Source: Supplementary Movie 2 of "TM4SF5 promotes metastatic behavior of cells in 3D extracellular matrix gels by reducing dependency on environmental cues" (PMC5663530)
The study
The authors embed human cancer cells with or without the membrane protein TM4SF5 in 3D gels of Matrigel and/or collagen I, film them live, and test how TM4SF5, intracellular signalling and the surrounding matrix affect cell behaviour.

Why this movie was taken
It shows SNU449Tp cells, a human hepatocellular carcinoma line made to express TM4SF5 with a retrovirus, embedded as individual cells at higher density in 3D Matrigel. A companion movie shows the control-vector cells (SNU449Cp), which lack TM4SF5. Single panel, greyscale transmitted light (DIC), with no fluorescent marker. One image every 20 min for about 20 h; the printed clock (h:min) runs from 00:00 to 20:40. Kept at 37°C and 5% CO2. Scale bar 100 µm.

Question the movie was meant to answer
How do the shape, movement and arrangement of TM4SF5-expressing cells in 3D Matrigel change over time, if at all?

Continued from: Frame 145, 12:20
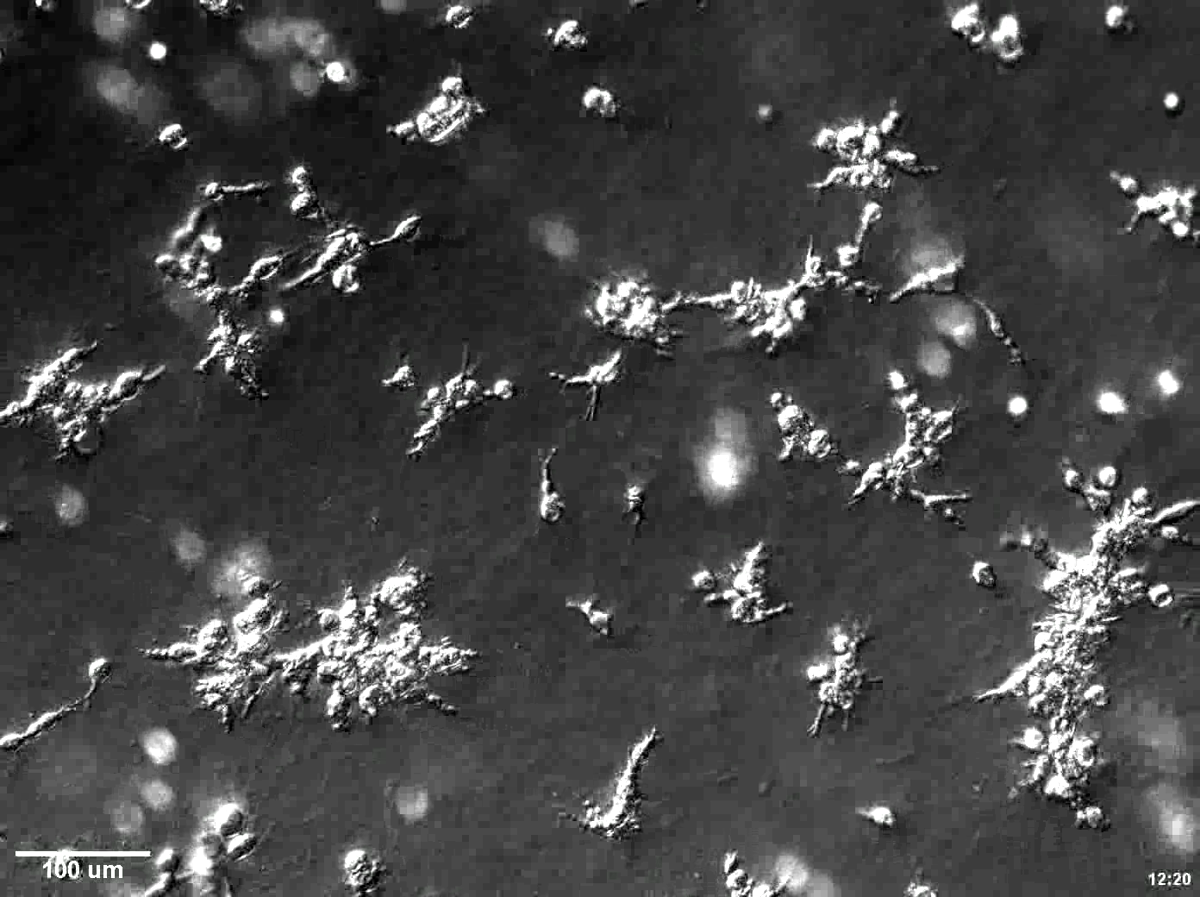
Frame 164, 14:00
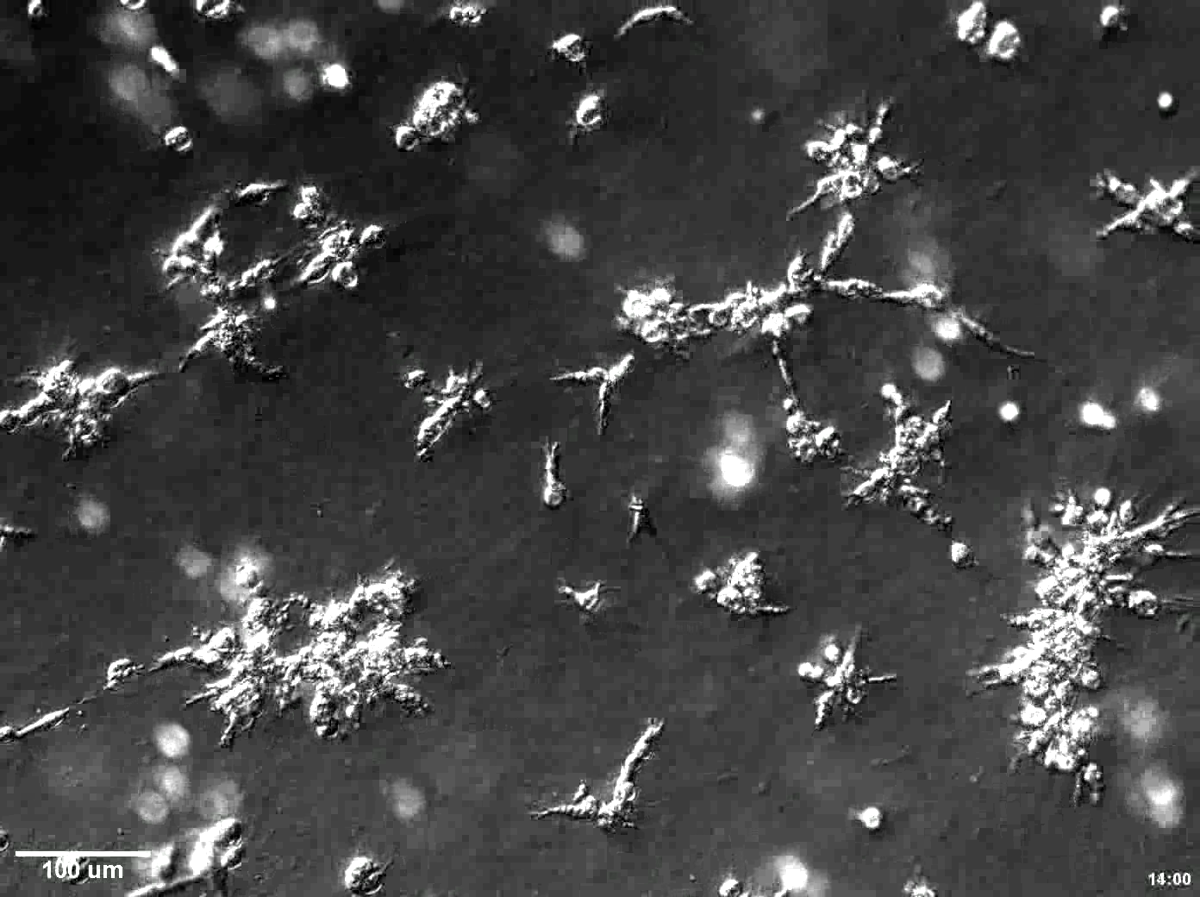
The cells are now joining neighbouring strands into a wider network while tension keeps shortening the older cords. The central chain gains two links: its right end meets the spindle cell beside it by 13:00 and becomes a straight cord by 14:00, and a thin strand, clear by 13:20, ties it to the small group below. Its left cluster moves inward, as expected if actomyosin pulls through the joined cells. The arm toward the group above, left by the broken arc, narrows the gap that opened earlier but does not visibly rejoin by 14:00.

A lone round cell extends a process toward the branched group's tail by 13:00, then moves to its tip as the tail lengthens, another case of both partners contributing. The large lower mass similarly connects to the tailed cell beside it.

The main cord compacts further from both ends, to about 240 µm. At the same time its upper end puts out several long tapered arms, and the group above it becomes spiky, so edge cells begin reaching into the matrix while gathering is still under way. Several small groups and singles keep probing without joining, probably because no partner is within reach.

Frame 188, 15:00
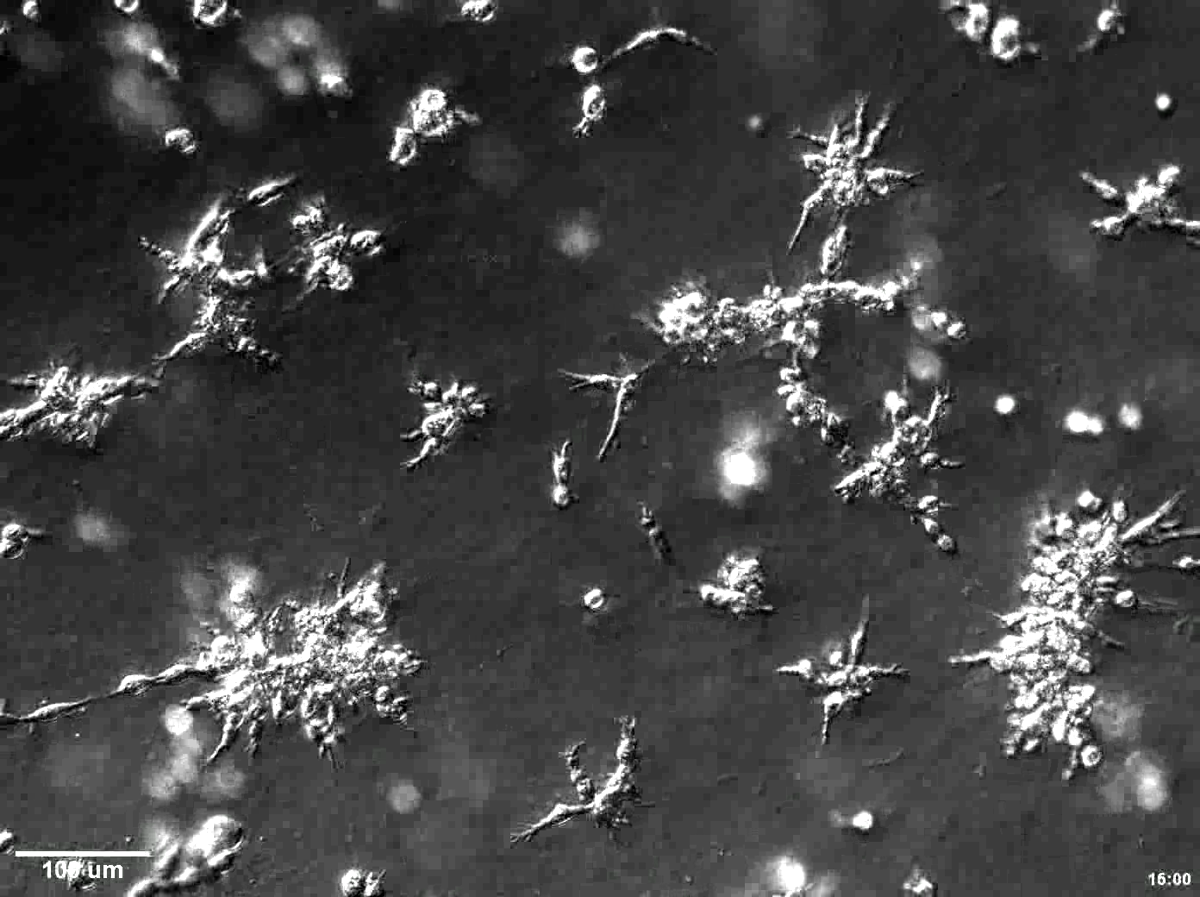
The cells are now filling thin links with cell bodies and pulling the network tighter. In the central chain, the fine strand to the small group below becomes a thick string of rounded cells by 15:00 and reaches the branched group beside it. The chain's left cluster moves further inward. Its right arm keeps a long tapered end until 15:20, but by 15:40 the end cell has rounded up in place and the arm has drawn back, shorter and thicker, so by 16:00 a few round cells are stranded just beyond it. Such a quick change probably reflects loss of grip, on the matrix and between the cells, under actomyosin tension.

The branched group draws in its tail together with the recruited cell, and the large lower mass's link to the tailed cell becomes a continuous straight cord. At upper left the cells trade contacts: the lower group of the loop finally joins its left neighbour, while the loop itself splits, consistent with competing pulls.

Small groups without partners instead extend spiky arms, but one probing single withdraws and rounds up by 15:40.

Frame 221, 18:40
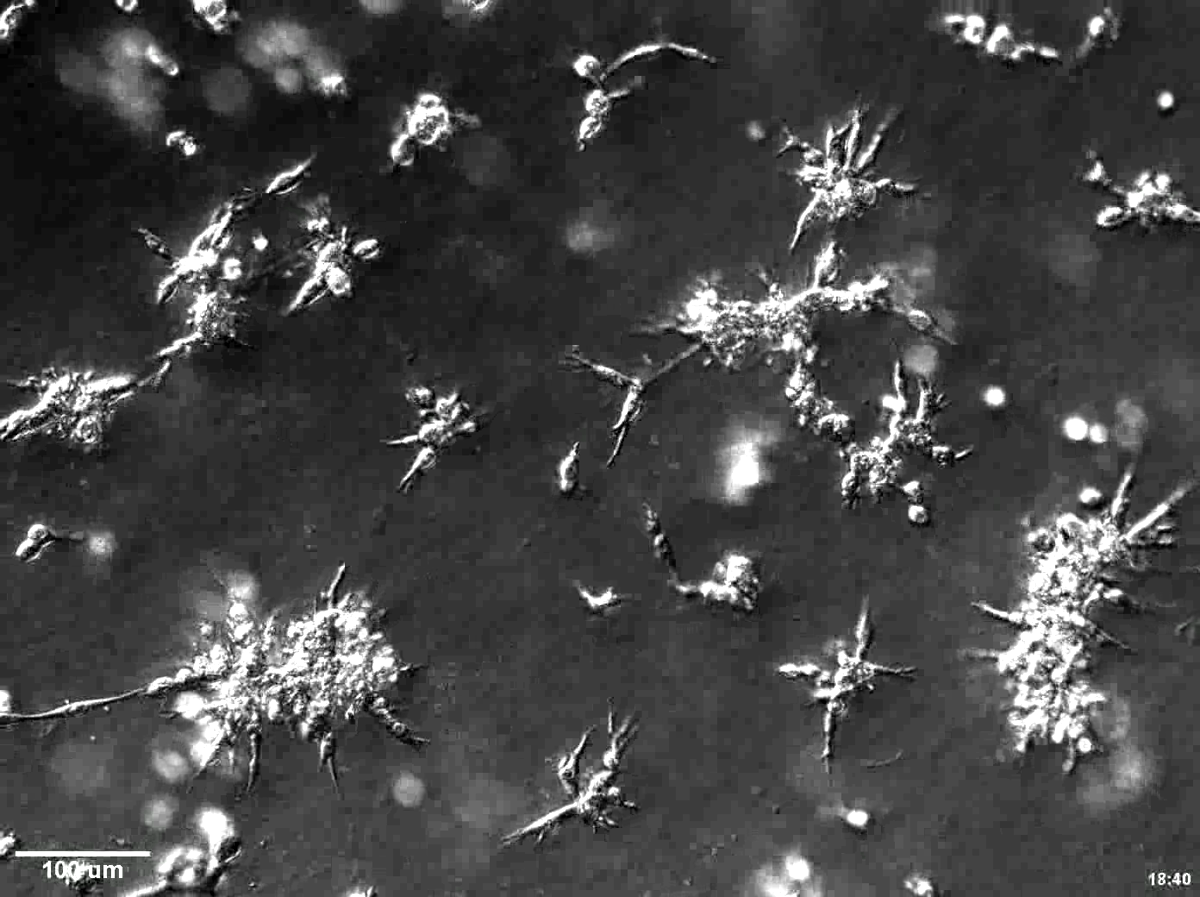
The cells have slowed their large-scale gathering by 18:40, while edge cells go on sending arms into the matrix and add a few more links. The large lower mass keeps roughly its size while its margin grows several spikes, clear by 17:20 and longer by 18:40, as the main cord's upper end did earlier. With most neighbours already absorbed, the outer cells probably grip matrix rather than one another, an early invasion-like behaviour, though none clearly detaches.

Where a partner is near, protrusion still leads. The forked cells beside the central chain gain a fine straight strand to it by 17:00, the compact group below links to an elongated cell, and two groups at upper right nearly join through a row of cells. The round cells stranded beyond the chain's right arm line up by 16:20, rejoin it by 17:00 and taper outward, so that break was repaired. The branched group still draws in its tail.

Rounding is also reversible in single cells: the one that had withdrawn its processes puts out arms again by about 17:40, and one long-rounded single has spread by 17:20, so it was viable but slow to polarise. Bright round cells in the split loop could be dividing, detaching or dying.

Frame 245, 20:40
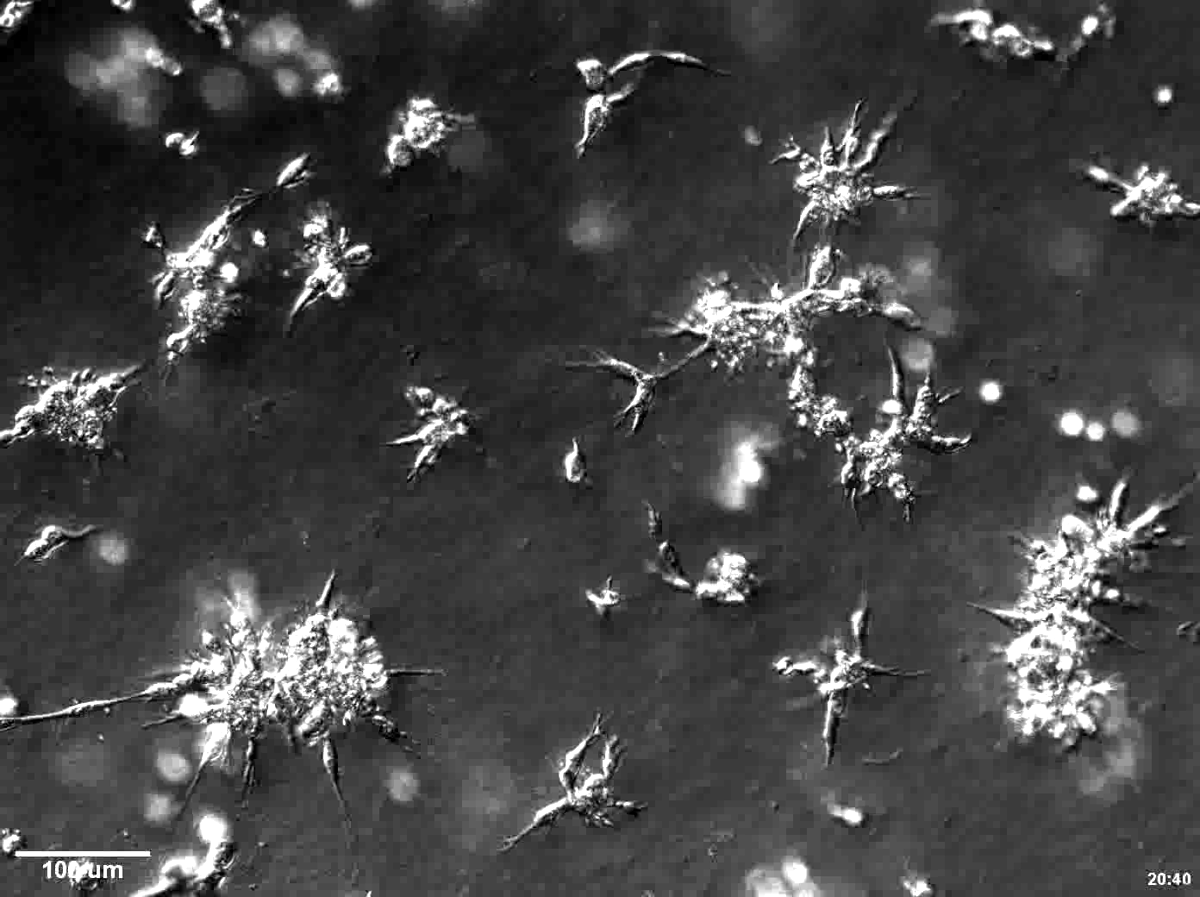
By the end of the movie, the cells are mostly remodelling established aggregates, contracting inside while protruding at the margin. The large lower mass keeps its bulk, but its outer cells lengthen fine spikes below and beside it, while the main cord draws in its foot and ends about 210 µm long. The branched group shows both behaviours in turn: its tail's round end cell is pulled toward the body by 19:40, then becomes irregular and spiky from 20:00. Regained matrix grip probably lets such edge cells protrude again.

Links remain labile. The forked cells beside the central chain draw in their lower prong, and the star-shaped group's link to its left neighbour thins and may have parted. The central chain's right arm also looks shorter, but it changes only at 20:20, when the whole image shifts in detail, so this may not be a true retraction.

Overall, these TM4SF5-expressing cells went from mostly rounded and dispersed to contractile, branched aggregates with invasion-like edges, though no clear escape is seen. Several singles remain round, so the response is uneven. In the companion movie, control-vector cells stay mostly round and barely gather over the same period, which supports a difference linked to TM4SF5.

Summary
The cells turn a dispersed population into contractile multicellular aggregates by extending processes, making contacts and pulling. At 00:00 most are smooth spheres, single or in small groups. By 03:00 neighbours have gathered into chains and clusters, and by 05:00 straight cords tie three clusters into a structure more than 250 µm long. Processes often make the first link, cell bodies then fill it, and the link shortens, probably through actomyosin tension carried by adhesions between cells. The main cord shows this best: it spans at least 350 µm at 06:20, about 240 µm at 14:00 and about 210 µm, as a thick mass, at 20:40. The two lower clusters are bridged by 07:00 and fused by 12:20. Separate in-focus objects fall from about 140 to 50 while the area they cover hardly changes, so this is gathering rather than growth.

Links are also lost: the upper arc breaks by 08:00 and the upper-left loop by 16:00, so the network grows by remodelling as well as addition. Edge cells send tapered arms into the Matrigel from about 12:00-14:00 at the main cord and by 17:00 at the lower mass. Gathering slows after about 16:00.

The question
The cells change in all three respects. Shape goes from round (00:00) to process-bearing within rounded chains (06:20), then to elongated cells at aggregate edges (14:00, 20:40). Movement is mostly convergent: cells and whole clusters approach neighbours, and many singles are recruited (10:40, 14:00), while a few stay round. Arrangement goes from dispersed cells to cords (06:20) to fewer, compact, spiky aggregates; the size-weighted mean cluster area rises about tenfold by 16:00 and then levels off. The edges look invasion-like, but no clear escape is seen.

In the companion movie, control-vector cells at similar density stay mostly round, with size-weighted cluster area near 1,400 µm² throughout, so the behaviour goes with TM4SF5 expression. One field each is not replication, and neither movie identifies the signalling. TM4SF5 is known to bind integrins, FAK and c-Src (PMC8315060).

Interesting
Control cells given the ROCK inhibitor Y27632, in another of the study's movies, do extend processes and form strands and straight cords, with less compaction than here. ROCK activity may therefore hold the control cells round, and TM4SF5 might act by rebalancing it; straight cords alone do not prove ROCK-driven tension. Elsewhere, blocking myosin II or ROCK slows Matrigel patterning by carcinoma cells (PMC6834294) and prevents endothelial networks (PMC6327038), so the requirement seems to depend on the cell. Confidence is moderate, since the treated cells were already partly linked at the start. Graded ROCK and myosin inhibition of the TM4SF5 cells would test it.

Processes often point at a neighbour before touching it, as beside one cluster at 01:00, between two clusters at 04:40 and toward a lone cell by 10:40. Cells may sense matrix strain or a soluble cue, though chance probing followed by stabilisation on contact could look similar. Confidence is moderate. Tracking protrusion angles and embedded beads would help separate these.

Bridges can hold for hours and then close, while others break. Closure may depend on the balance between tension, matrix anchorage and junction strength. I am confident of the behaviour, less so of the cause. Laser-cutting cords and measuring recoil, or weakening cadherin or integrin adhesion, would test it.

Late aggregates have granular cores and tapered edge cells (20:40), whereas individual round cells were distinct at 06:20. This could mean leader-like edge cells around a compacted core, or blebbing and death inside; confidence is low. Confocal imaging with actin, viability and caspase reporters would tell.

